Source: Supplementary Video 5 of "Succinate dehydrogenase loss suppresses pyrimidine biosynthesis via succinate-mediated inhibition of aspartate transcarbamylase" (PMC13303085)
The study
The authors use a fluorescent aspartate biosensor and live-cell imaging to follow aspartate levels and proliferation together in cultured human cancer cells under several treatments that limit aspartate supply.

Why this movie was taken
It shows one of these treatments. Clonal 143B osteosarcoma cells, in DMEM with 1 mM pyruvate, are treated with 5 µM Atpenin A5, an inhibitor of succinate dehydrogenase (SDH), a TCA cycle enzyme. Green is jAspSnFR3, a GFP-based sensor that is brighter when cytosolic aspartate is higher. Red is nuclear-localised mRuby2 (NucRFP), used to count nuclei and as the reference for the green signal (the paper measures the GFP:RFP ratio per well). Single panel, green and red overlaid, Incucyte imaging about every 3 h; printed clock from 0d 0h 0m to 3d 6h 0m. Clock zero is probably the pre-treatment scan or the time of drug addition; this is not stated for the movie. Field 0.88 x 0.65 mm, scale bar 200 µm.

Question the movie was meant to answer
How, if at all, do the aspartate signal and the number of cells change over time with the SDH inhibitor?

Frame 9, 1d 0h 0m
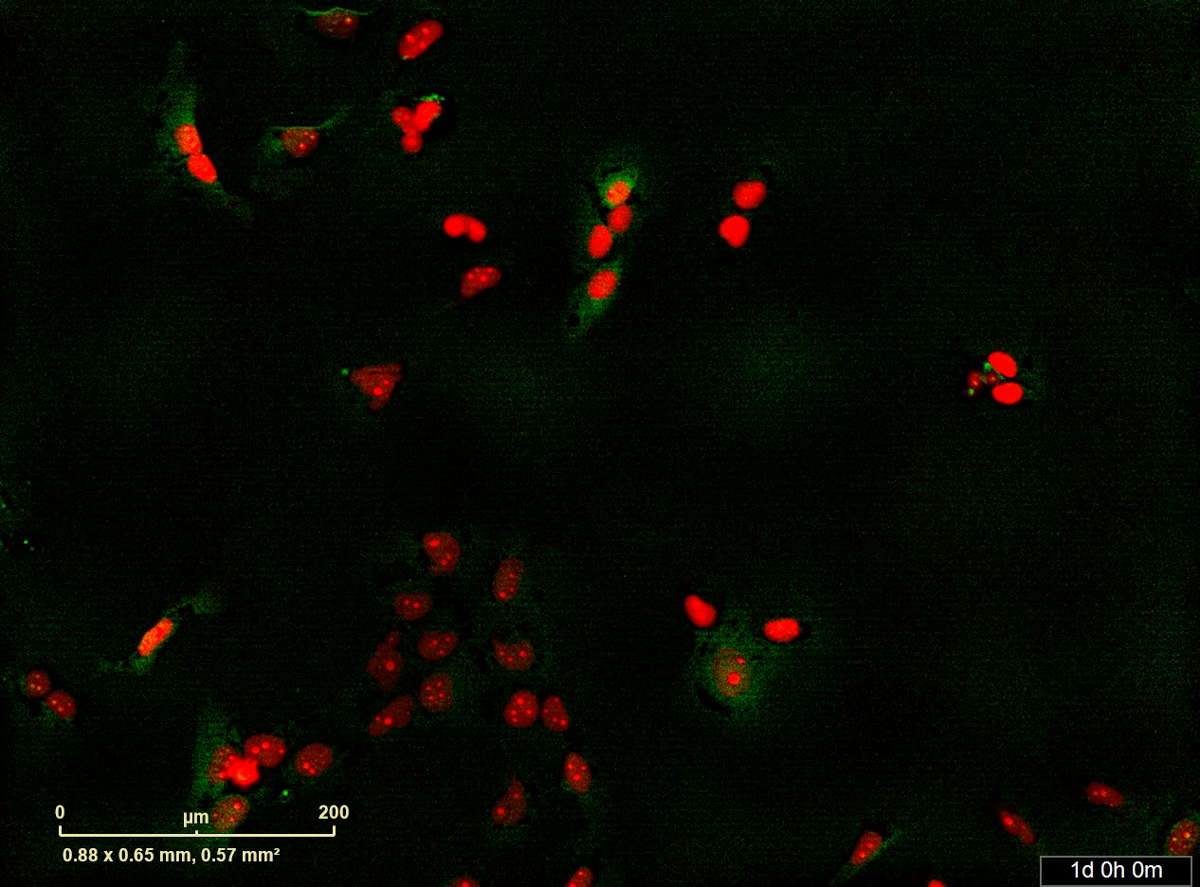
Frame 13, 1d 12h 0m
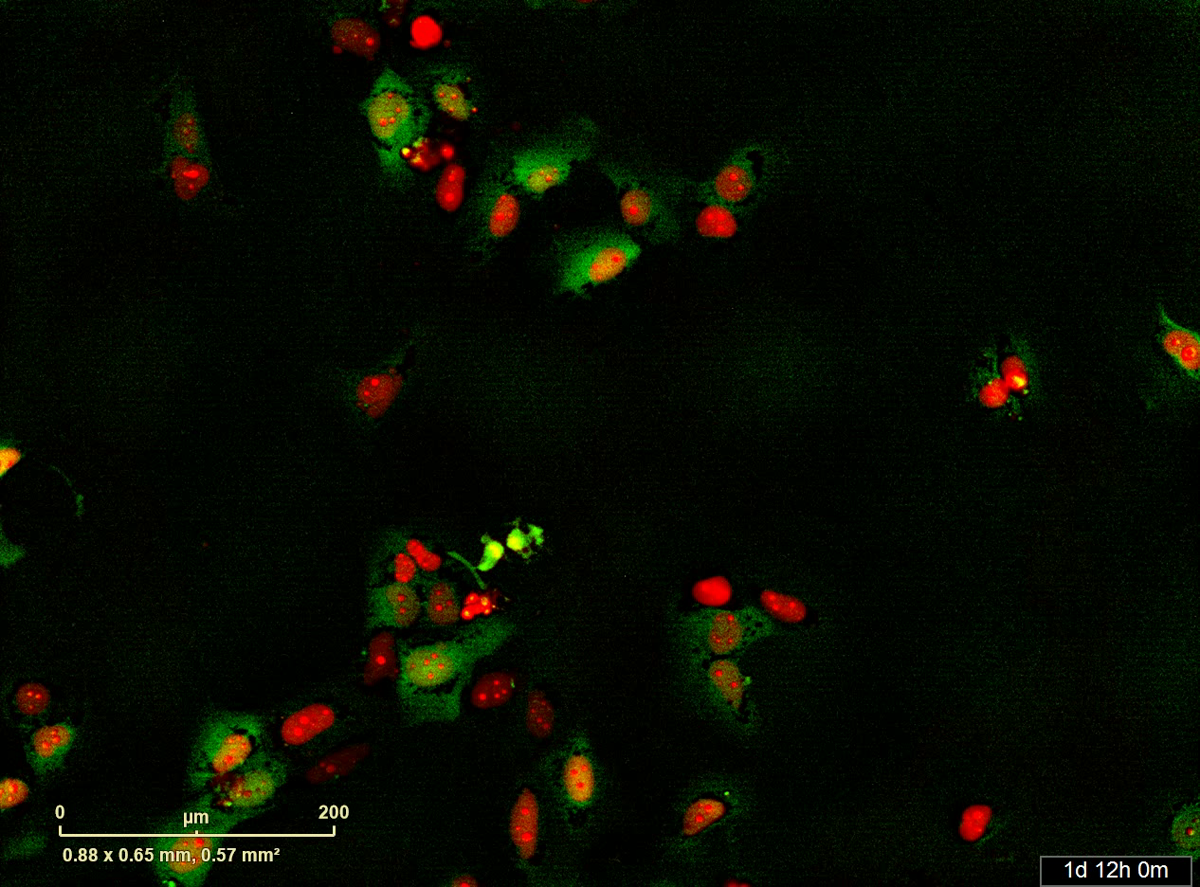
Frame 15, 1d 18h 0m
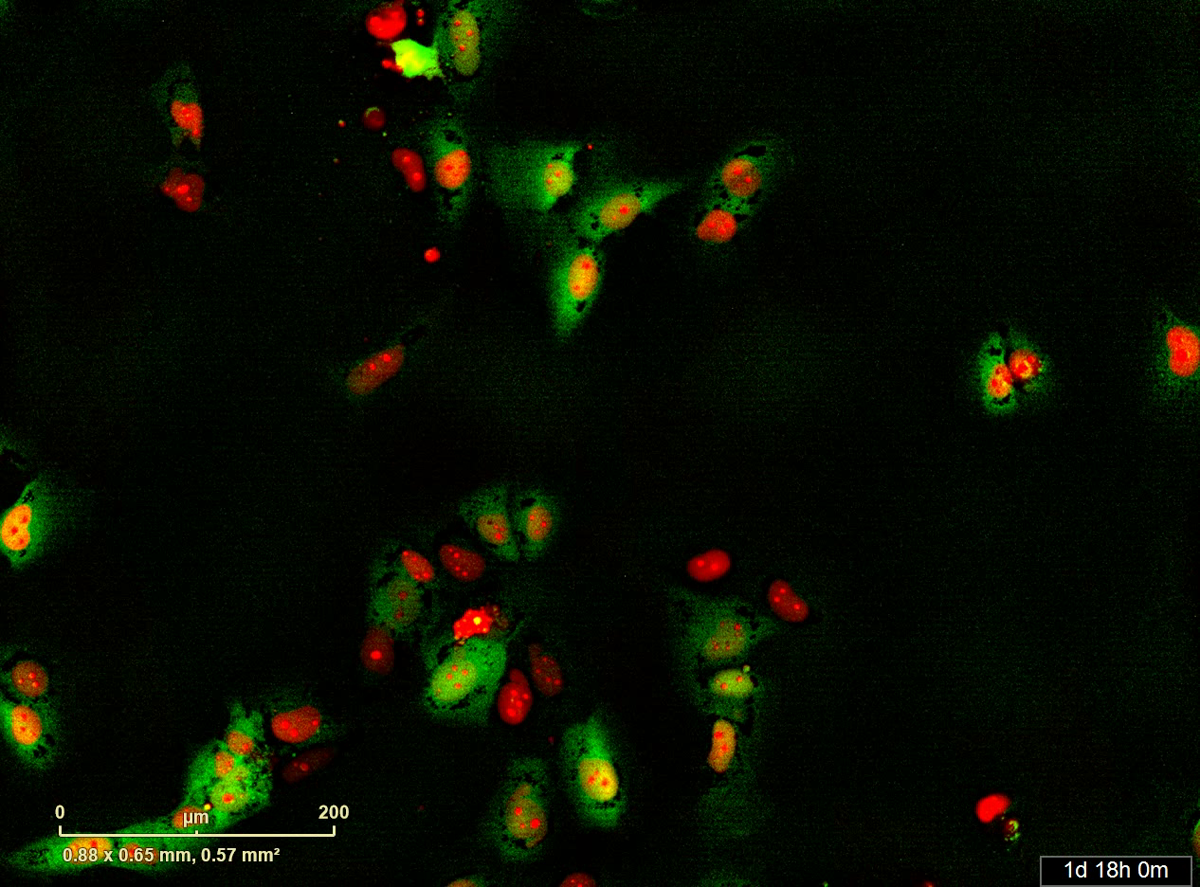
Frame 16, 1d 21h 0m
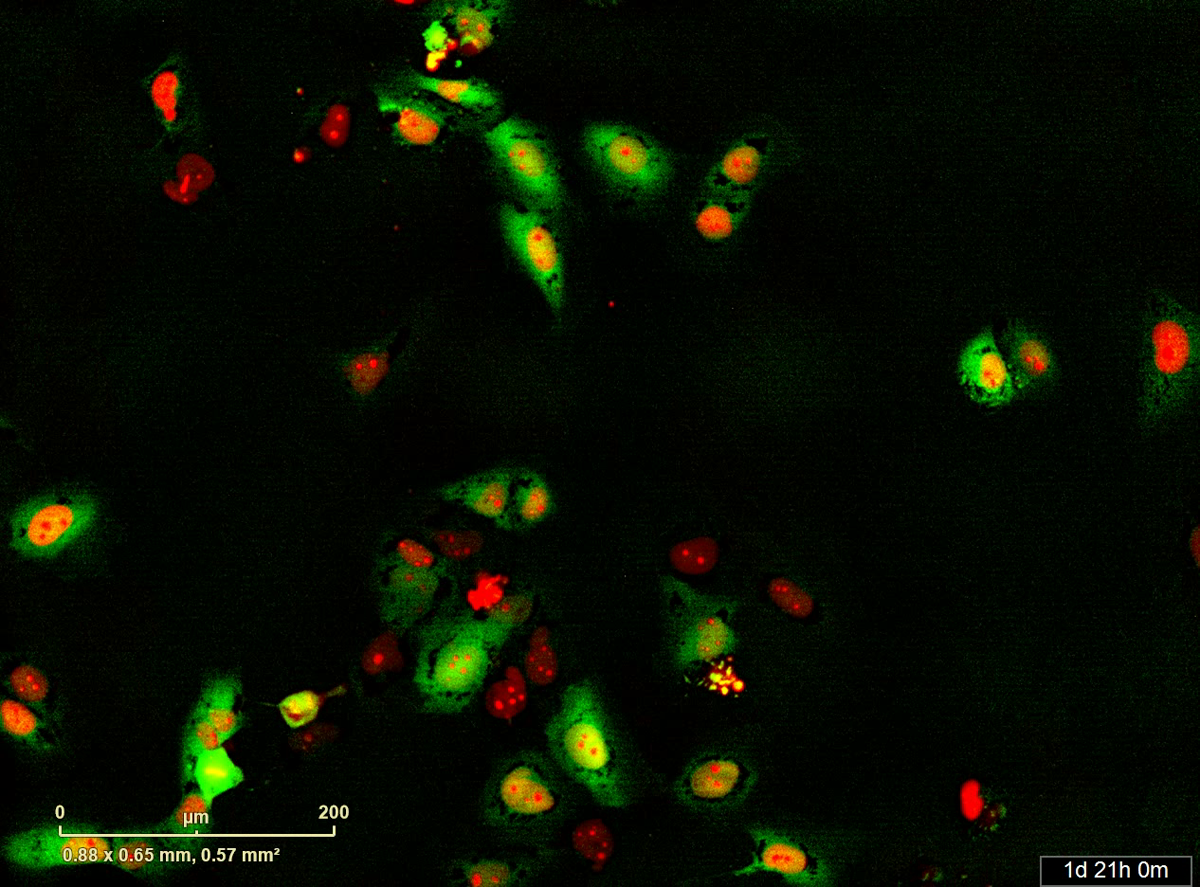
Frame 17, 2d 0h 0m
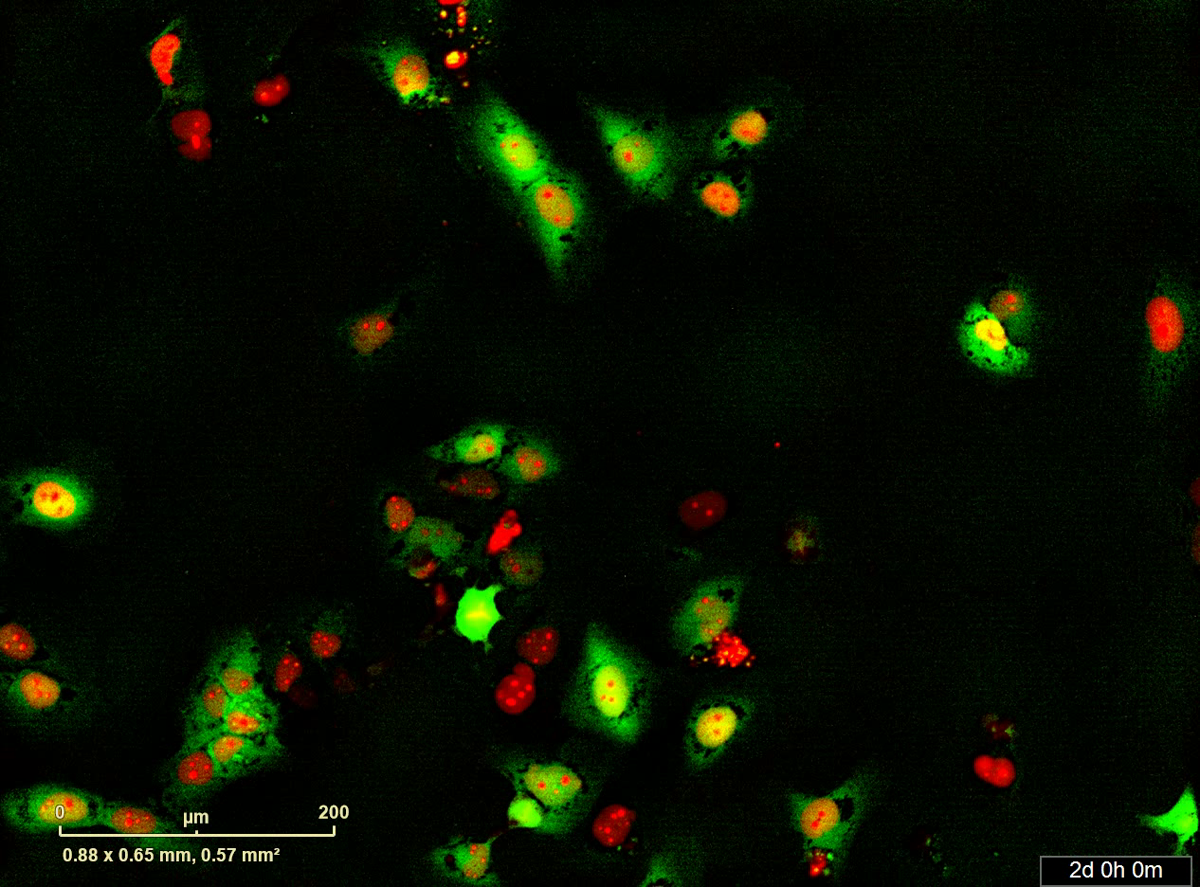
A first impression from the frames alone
Aspartate signal recovers to near its starting level with the SDH inhibitor nominally still present. Frames: jAspSnFR3 falls by 3 h, is near background by 6-9 h, stays low for about a day, then climbs from about 1d 3h to 2d 3h in many cells. In the four-cell group it rises without division or a matching rise in NucRFP. Known: SDH block limits aspartate synthesis, and pyruvate carboxylation or reductive glutamine use can bypass it. Inference: the day-long lag looks more like slow adaptation (induced enzymes, changed redox or complex I activity, reduced consumption) than a bypass that was already running. Inhibitor loss or sensor accumulation could also produce it.

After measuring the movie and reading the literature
Aspartate rebounds in drugged cells; already the paper's result
When an energy-cycle enzyme is blocked, the cells' aspartate signal collapses within about half a day and then returns in about two thirds of the cells over the next day, which is real but is the effect the source paper itself reports and explains.

What cannot be tested comes first: the movie holds one field of one treated well, has no control sensor, and shows no mechanism. There is no second movie of this treatment.

The observation is real. Green nuclei number 24 of 45 at time zero, 4 of 62 at 21 h and 53 of 76 at 45 h. Mean nuclear green falls from 62 to 6-9 at 12-24 h and returns to 76 at 45 h; summed green/red goes from 1.62 to 0.20 to about 1.46. Of 32 linked nuclei dark at 24 h, 20 are green by 45 h and 12 are not; only 34 of 65 nuclei could be linked. Median red stays flat, though red rose by over 20% in 12 of 34 linked nuclei. In the four-cell group, the cells darken and re-brighten with no division in frames 9-16, to about 65% of their mothers' level. The fall is gradual over about 12 h and the recovery staggered.

Among the other four movies, none returns to near its start after a collapse. Rotenone (Video 3) and aspartate withdrawal (Video 4) show small late rises, 0.11 to 0.25 and 0.29 to 0.51. Of linked dark nuclei, 8 of 43 and 15 of 56 brighten there, against 20 of 32 here.

The first reader's interpretation is partly right. It favoured slow adaptation and listed induced enzymes, changed redox or complex I, or reduced consumption. The source paper's experiments, not the movie, decide: AA5 and the SDH block persist; LC-MS shows more aspartate at 44 h than 24 h; uridine abolishes the rebound and brequinar mimics it; succinate inhibits human ATCase, and rotenone delays and suppresses the rebound. So reduced consumption is the supported branch, and lowered complex I activity as the cause is disfavoured. Alternative synthesis must still supply some aspartate; long-term SDHB-knockout clones use it (PMC13228284).

Novelty is nil. The paper states that aspartate rebounds from about 24 h to near its initial value by about 48 h, citing Fig. 1d, Extended Data Fig. 1f and this very video, and builds its Fig. 7 model on it. The 2025 preprint reports it too. Figure images could not be opened, so I rely on text and legends; the supplementary PDF holds only guide and primer tables.

What is left is uneven recovery between cells. Since 21 of 45 nuclei are dim before any drug effect, uneven sensor expression may explain it.

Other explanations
(1) Induced synthesis (pyruvate carboxylase, reductive glutamine use, lowered complex I). For: SDHB-knockout clones adapt this way over long culture (PMC13228284); complex I block promotes alternative aspartate synthesis in SDH-impaired cells (PMC10027318). Against: uridine abolishes the rebound and complex I block suppresses it. Probably supplies residual aspartate; about 8% as main cause. Tracing during the rebound, the direct test, cannot be run here. 
(2) Inhibitor loss or SDH recovery. Against: AA5 stays high at 10-66 h, succinate/fumarate >1,000-fold above control at all time points. <1%. 
(3) Sensor build-up in slowly dividing cells. For: cannot be excluded from the movie; no control sensor; Videos 3 and 4 also drift up slightly late; the paper reports larger cells with AA5. Against: the rotenone drift is far smaller, and LC-MS confirms the rise. About 2%. 
(4) Display scaling, focus, bleaching. Against: stable empty patch and median red. <1%. 
(5) Survivor selection or cell entry. For: 31 of 65 nuclei could not be linked from 24 to 45 h. Against: 20 of 32 linked dark nuclei and the four-cell group re-brighten themselves. <1% as main cause.

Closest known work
Nearest: PMC13303085 (source, opened): same movie, same rebound and time course, mechanism tested. Nothing of the observation is left as new. 
PMC11870577 (2025 preprint of the source, passages opened): same fall and rebound after AA5 and same ATCase explanation; it reports no proliferation rebound. 
PMC13228284 (2026 preprint, passages opened): SDHB-knockout clones adapt by complex I suppression or pyruvate carboxylase; slower genetic adaptation, not this drug rebound. 
PMC10027318 (eLife 2023, passages opened): AA5 in 143B, LC-MS at 6 h, complex I block promotes aspartate synthesis; no rebound time course in the passages read. 
PMC10942590 (sensor paper, passages opened): sensor follows fall and recovery after rotenone then pyruvate and does not respond to succinate; different treatment. 
PMC4632646 (not opened, abstract start only): SDH loss creates dependence on pyruvate carboxylation.

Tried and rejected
First segmentation run returned nothing, replaced by a check. Nucleus linking added in a check: incomplete (34 of 65 kept at 45 pixels, 20 of 65 at 30 pixels), same direction at both limits. Made unlikely: display rescaling, background drift, saturation, rising red reference (median flat, but up >20% in 12 of 34), repeated frames in the window. Drug loss, sensor build-up as sole cause rejected on the paper's data, not mine. The same measures find sustained loss in Video 3 and no early collapse in Videos 1 and 2 (Video 2 declines steadily to about 0.19 of its start). Absolute levels are not compared between movies.

